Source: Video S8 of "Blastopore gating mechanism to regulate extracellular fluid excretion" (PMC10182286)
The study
The authors study how early Xenopus laevis embryos, which have no functional muscle yet, control the fluid in the archenteron, an internal cavity that opens at the posterior end through the slit-like blastopore. They use pressure microelectrodes, physical perturbations and imaging.

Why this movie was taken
It tests the role of actomyosin contraction. Y27632 inhibits Rho-kinase, which is involved in myosin phosphorylation. At stage 18, 1 nL of Y27632 solution (lower embryo) or mock buffer (upper embryo) was injected into the tissue at the ventral end of the blastopore. The vitelline membrane had been removed. Lateral views, fluorescence stereomicroscope. Green: cells (Alexa 647-dextran). Magenta: extracellular (archenteron) fluid (Alexa 568-dextran). Alexa 488 hydrazide, shown cyan in the matching figure, was co-injected in both to mark the injection site. The clock is in minutes, with injection at 0; imaging began about 1 min later and the last frame reads 200.0 min. The file opens with a title card; frame interval and scale are not given for the movie.

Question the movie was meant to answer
Does locally inhibiting Rho-kinase at the ventral blastopore change the behaviour of the blastopore and the archenteron fluid, compared with mock injection, and when?

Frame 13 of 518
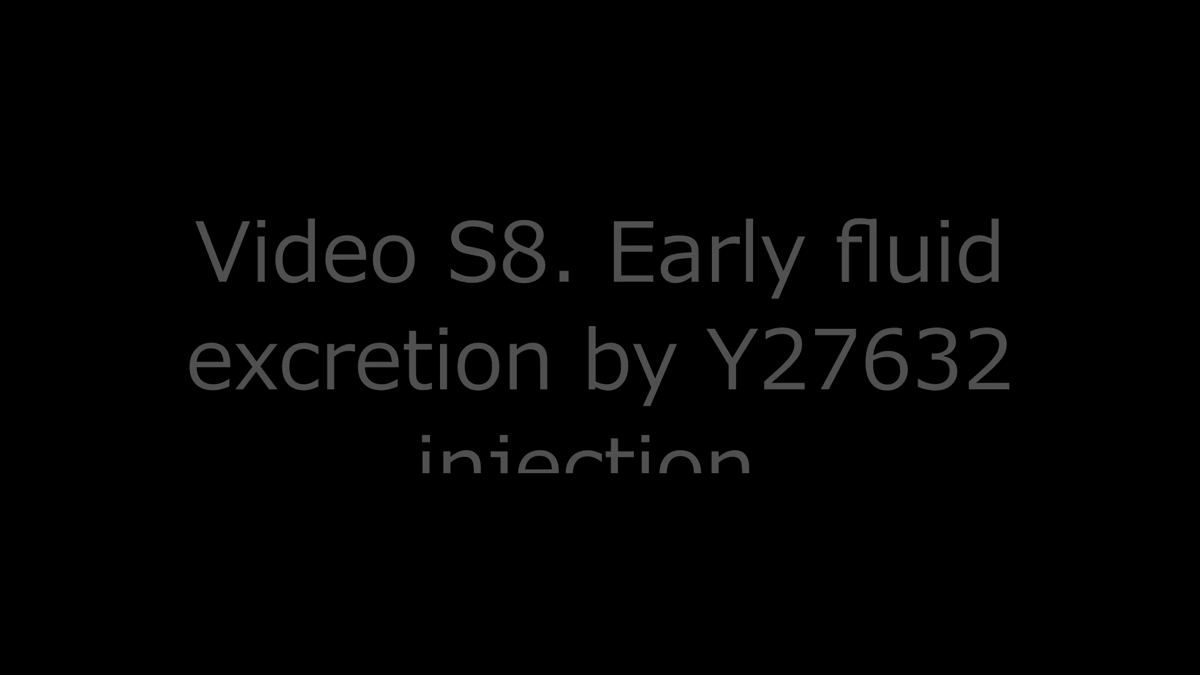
The system is a stage 18 Xenopus laevis neurula holding fluid in its archenteron, the endoderm-lined cavity that will become the gut lumen. The cavity's only route to the outside is the blastopore, a narrow posterior slit. With no functional muscle yet, the embryo must hold or release this fluid with ordinary embryonic tissue. In other epithelia, Rho-kinase keeps myosin II active by phosphorylating its regulatory light chain and restraining myosin phosphatase, so actomyosin networks sustain tension. Tissue around the blastopore probably uses such tension to keep the slit pressed shut against luminal pressure.

The experiment weakens that tension locally: Y27632 goes into the ventral blastopore tissue of one embryo and buffer into the other, which controls for the needle wound and added volume. Dextran in the cells will show tissue shape, and dextran in the archenteron fluid will show whether fluid stays in or escapes. If contractility holds the slit closed, the treated embryo should leak sooner; if contraction instead drives expulsion, release should be delayed or weakened.

No embryo is visible yet, only a title announcing "early fluid excretion" after Y27632. That is the authors' conclusion, so the state of both blastopores and cavities remains to be seen.

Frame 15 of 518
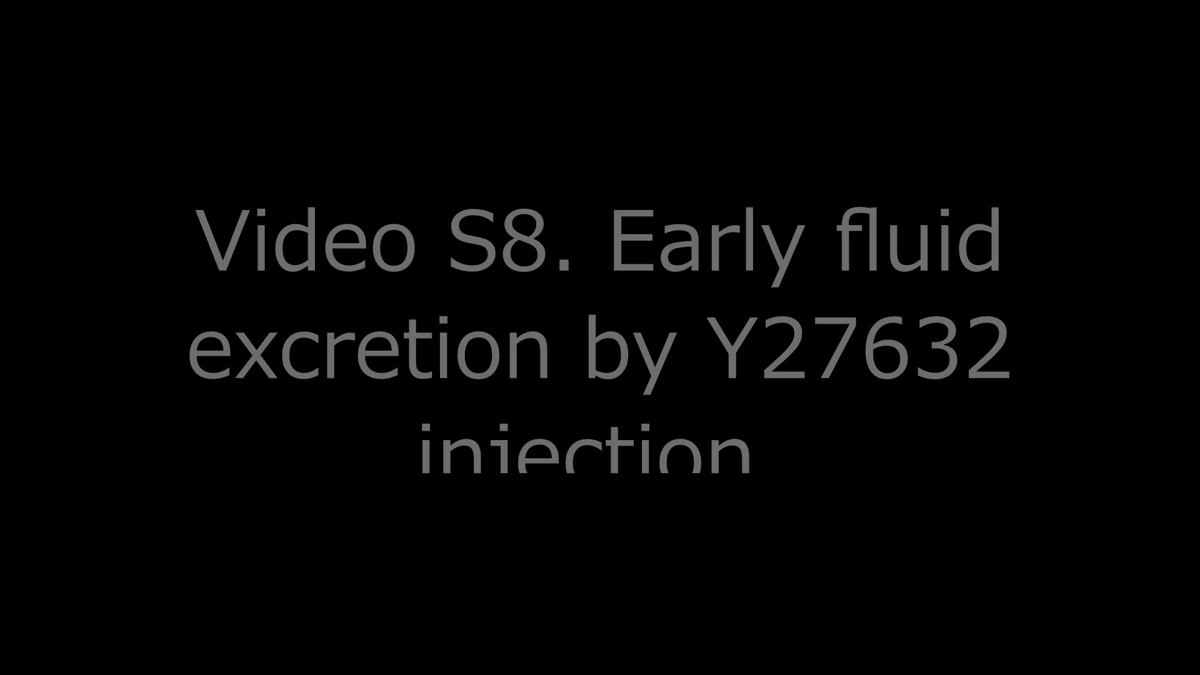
Neither embryo is on view yet, so this interval says nothing about how the blastopore or the archenteron fluid behaves; only the title card is still coming up, and no experimental time has passed on it. The prediction from the earlier note therefore stands untested: if Rho-kinase-dependent tension in the ventral blastopore tissue helps keep the slit shut, the Y27632 embryo should lose labelled archenteron fluid before the buffer-injected one does.

The title's word "excretion" is the authors' reading, and it leaves open whether fluid leaves because the slit relaxes under existing luminal pressure or because tissue elsewhere squeezes the cavity. When the embryos appear, the order of events will help separate these: a slit that gapes before the cavity shrinks would favour a weakened seal, though needle damage would have to be judged against the mock embryo.

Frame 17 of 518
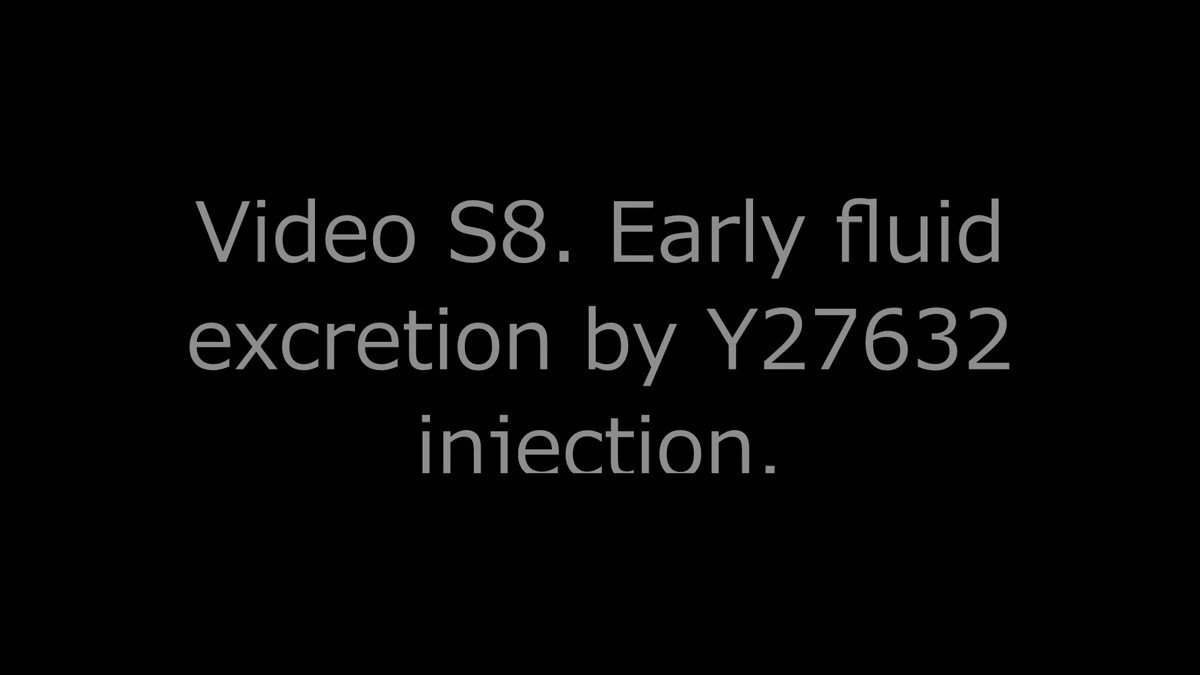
The embryos are still not on view, so neither blastopore nor archenteron can be read; the title card is only finishing its appearance, and no experimental time has passed. The competing explanations stay exactly where the earlier notes left them.

One point will matter for reading the first embryo frames. Y27632 is a small, diffusible molecule that competes with ATP at Rho-kinase, and in other cells it lowers myosin light chain phosphorylation within minutes. Imaging starts about 1 min after injection, so the ventral blastopore tissue may already be softening when the record opens, and a true pre-drug baseline will be missing. The mock embryo will therefore have to serve as the reference. The drug will probably also spread beyond the ventral lip, and the co-injected Alexa 488 hydrazide marks where the injection went rather than how far inhibition reaches.

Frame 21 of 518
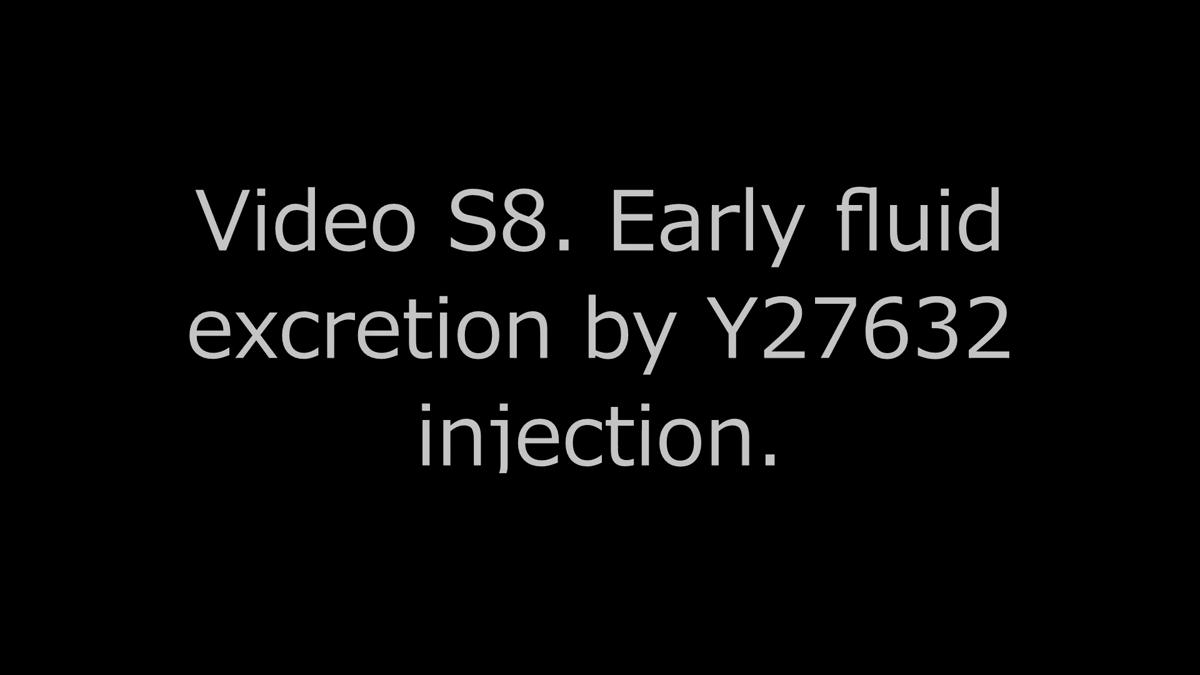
Neither embryo has appeared yet, so the blastopore and archenteron of the treated and mock animals remain unread; only the title card has brightened, and no experimental time has passed. The prediction of earlier fluid loss after Rho-kinase inhibition is neither supported nor weakened.

The word "early" in the title does imply something to test: that an untreated embryo would also release archenteron fluid, only later. If so, the mock embryo should not simply stay sealed for the whole 200 min but might empty on its own schedule, and the drug would be shifting the timing of a normal event rather than creating an abnormal leak. A mock embryo that never releases fluid within the record would leave that open, because the movie could then show only that the treated blastopore gave way first.

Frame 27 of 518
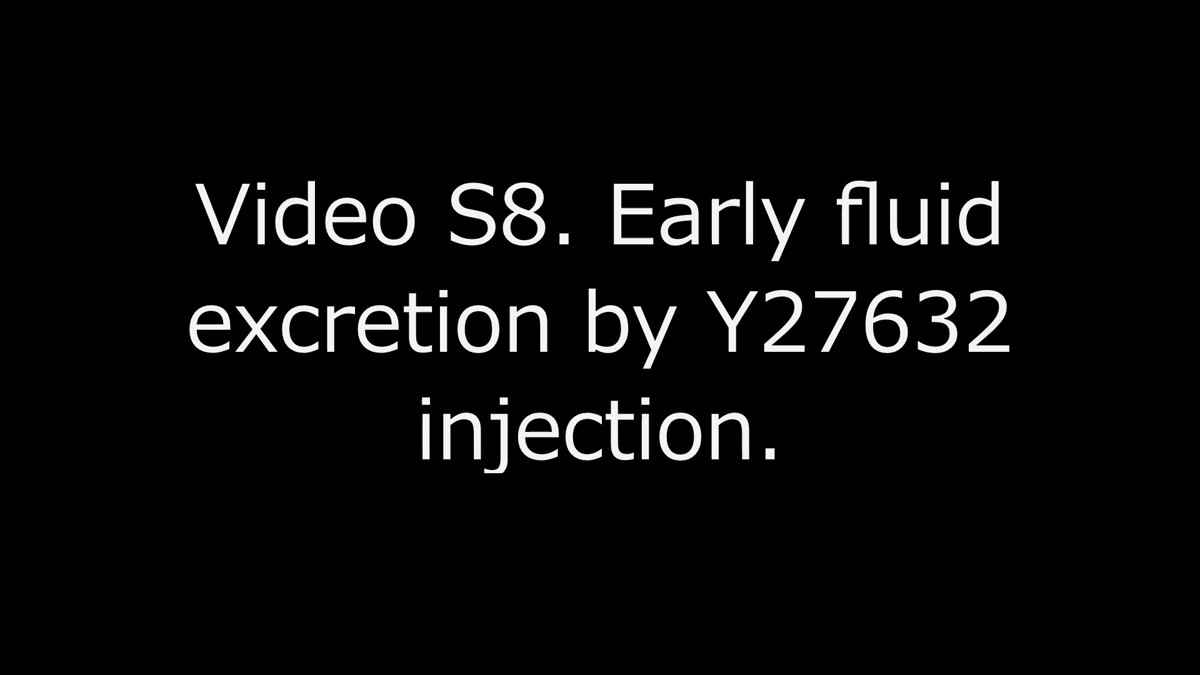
The embryos are still out of view behind the title card, so nothing can be said yet about either blastopore or archenteron, and the prediction of earlier fluid loss after Rho-kinase inhibition remains untested.

One further point will help in reading the embryos. Fluid leaving through the blastopore depends on two things: the pressure in the archenteron and the resistance of the closed slit. Y27632 placed in the ventral lip should mainly lower the resistance, but if it spreads it could also relax the body wall and lower the pressure, which would work against release. Early loss of labelled fluid in the treated embryo would therefore suggest that the effect on the slit outweighs any loss of driving pressure. The movie reports fluid position and tissue shape, not pressure, so that balance can only be inferred here.

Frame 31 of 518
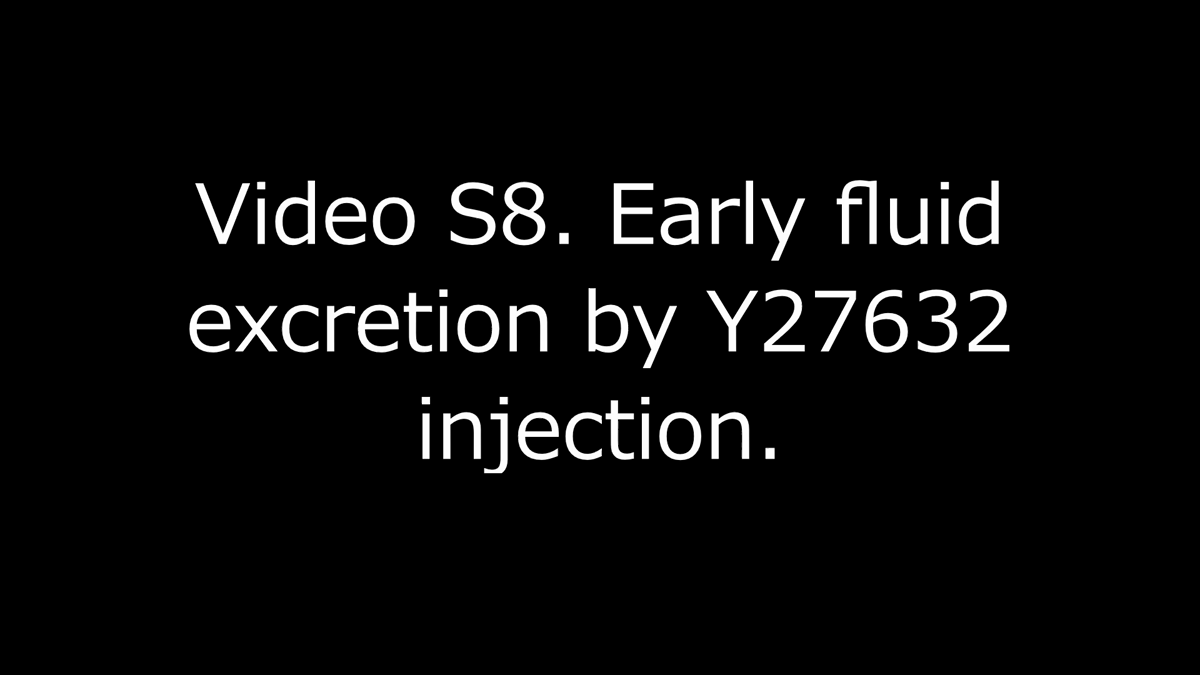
Neither embryo is on view yet, so the blastopore and archenteron of both animals remain unread; the title card still fills the record, no experimental time has passed, and the prediction of earlier fluid loss after Rho-kinase inhibition is untouched.

One caution applies once they appear. The archenteron dextran reports where fluid is, and a fall in its signal need not mean fluid has left: bleaching, dilution by newly entering water, or thicker tissue over the cavity could also dim it. Real release should combine a dimmer or smaller cavity with labelled fluid emerging at the blastopore, or with the cell-labelled body wall visibly drawing inward. Bleaching would probably affect both embryos similarly, so the mock animal helps to exclude it.

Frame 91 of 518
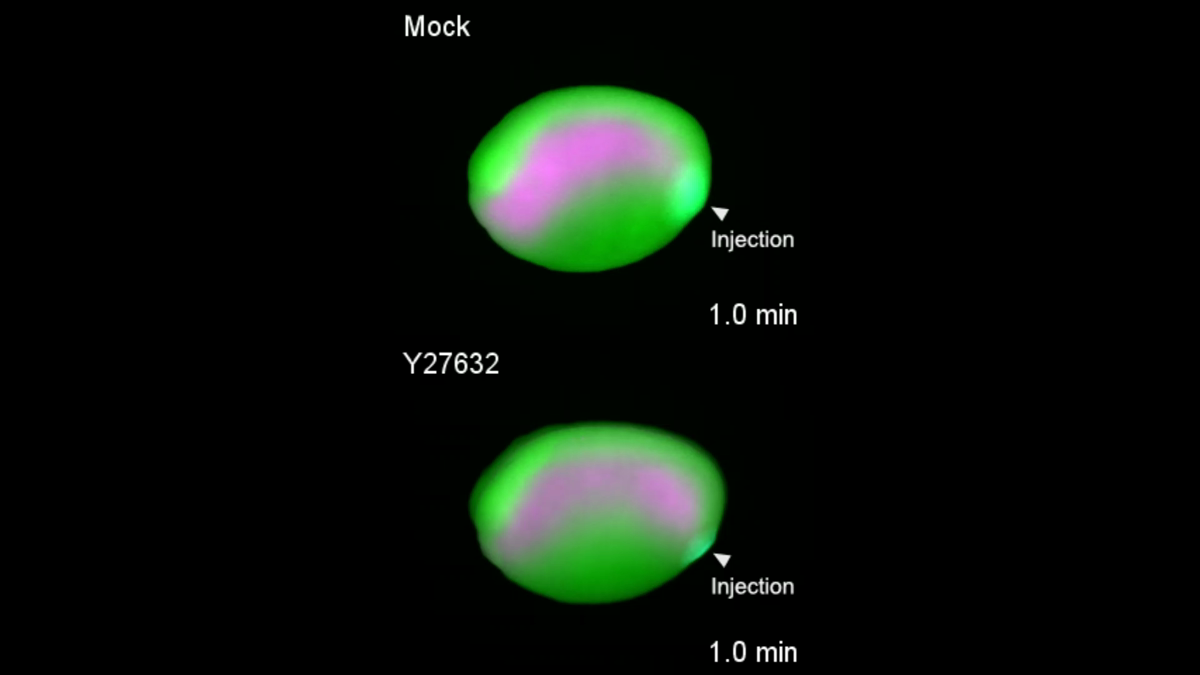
Both embryos still hold their archenteron fluid 1 min after injection, so neither the needle wound nor the added volume has emptied the cavity. The fluid dextran fills a crescent arching from the anterior end toward the blastopore, between the dorsal body wall and the yolk-rich ventral endoderm. No labelled fluid is visible outside either posterior end. The slit is therefore probably still resisting luminal pressure, though the opening itself cannot be resolved in this lateral view.

The two animals do not start out identical. Fluid signal is strong anteriorly and mid-dorsally in the mock embryo, but weaker overall and brightest near the blastopore in the treated one. Dye loading, overlying tissue or cavity shape could explain this; a drug effect within a minute is less likely. Alexa 488 marks a larger posterior patch in the mock, so delivery also differed somewhat. Each embryo is best judged against its own start.

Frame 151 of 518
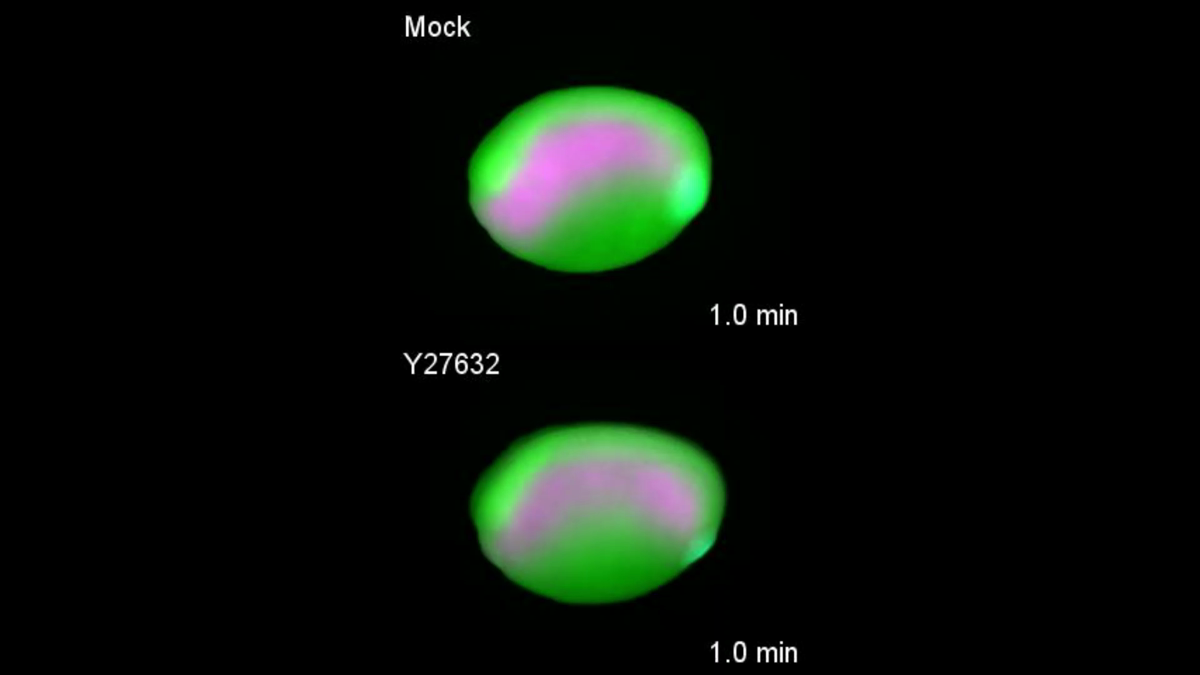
Both embryos are unchanged because no experimental time has passed: the clock still reads 1.0 min and only the injection pointers have gone. The steady fluid signal therefore says nothing yet about whether the blastopore can hold, and Rho-kinase inhibition has had no further time to act.

This held view is the nearest thing to a starting state for each animal. In both, the archenteron fluid lies as a continuous arch over the ventral endoderm, and the body wall outside it is smooth and convex, as expected of a filled cavity, though shape alone cannot report its pressure. In the treated embryo the Alexa 488 patch lies at the ventral posterior corner, just below the brightest fluid. If the drug softens that tissue, the nearby posterior fluid and the adjoining body contour are where a change would probably show first.

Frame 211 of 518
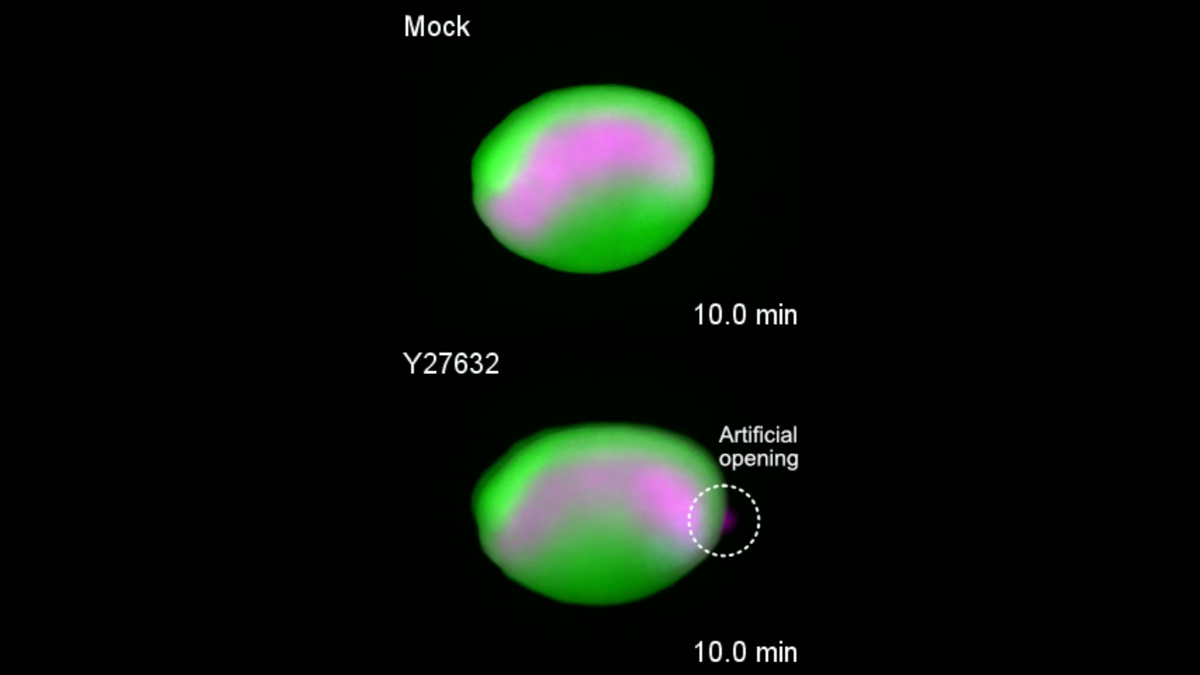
The treated embryo has begun to leak archenteron fluid: a bead of fluid dextran appears outside the posterior end at about 5.5 min and grows steadily through 10 min, while the mock embryo releases none. Loss of Rho-kinase-dependent myosin tension probably lowers the resistance of the posterior tissue, letting existing luminal pressure push fluid out. The bead emerges about a sixth of the body height dorsal to the original injection patch, which argues against simple backflow at the needle entry. In another embryo of this study a foil strip marks the blastopore near mid-height at a comparable time before release, so the slit is a plausible exit. The side view does not show it, though, and the authors label the site an artificial opening.

The posterior fluid signal brightens in both embryos, by nearly 30%, faster in the treated one. It therefore does not specifically report softening; settling after injection could do it. From about 4 min the treated embryo's total internal signal slips by about 3%, in its anterior and middle parts, and the mock's does not. The body outline barely changes, so this is a small leak with no visible squeeze, which favours a weakened seal. Alexa 488 spreads and fades in both embryos within minutes, so the drug has probably spread beyond the ventral lip too.

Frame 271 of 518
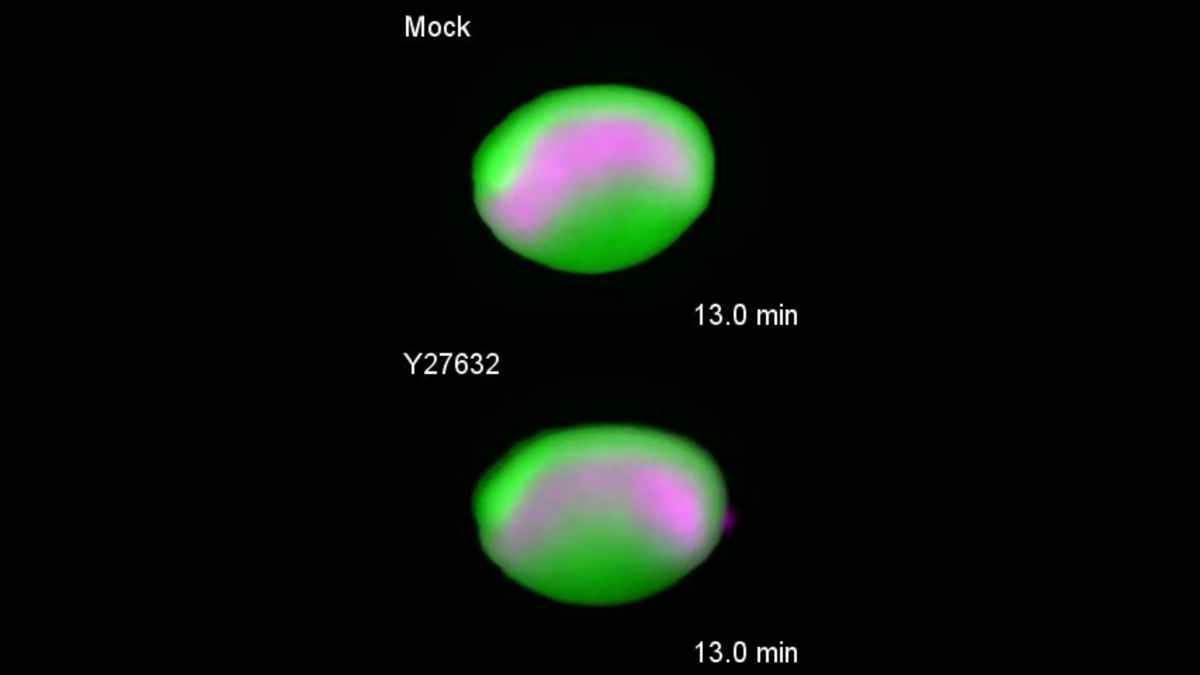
The treated embryo's leak stays small and slow: the bead of labelled fluid persists at the posterior surface at 13 min, about 20% larger than at 10 min, while the mock embryo still releases nothing. Most of the archenteron fluid remains inside, with the posterior pool as bright as before and the body outline unchanged. The anterior and middle parts of the treated cavity dim by about another 3%, which the mock's do not, so the fluid lost at the back is probably replaced along the cavity from the front. The opening probably still has high resistance, or the pressure driving flow is modest. A full collapse of the seal should have shrunk the cavity visibly.

The Alexa 488 haze beneath the posterior pool has faded further, so the injected solution is probably still dispersing. Rho-kinase inhibition may likewise be widening while weakening at its source, though the dye cannot report drug activity. Steady seepage would fit either a drug-relaxed slit or a needle track held open by softened tissue.

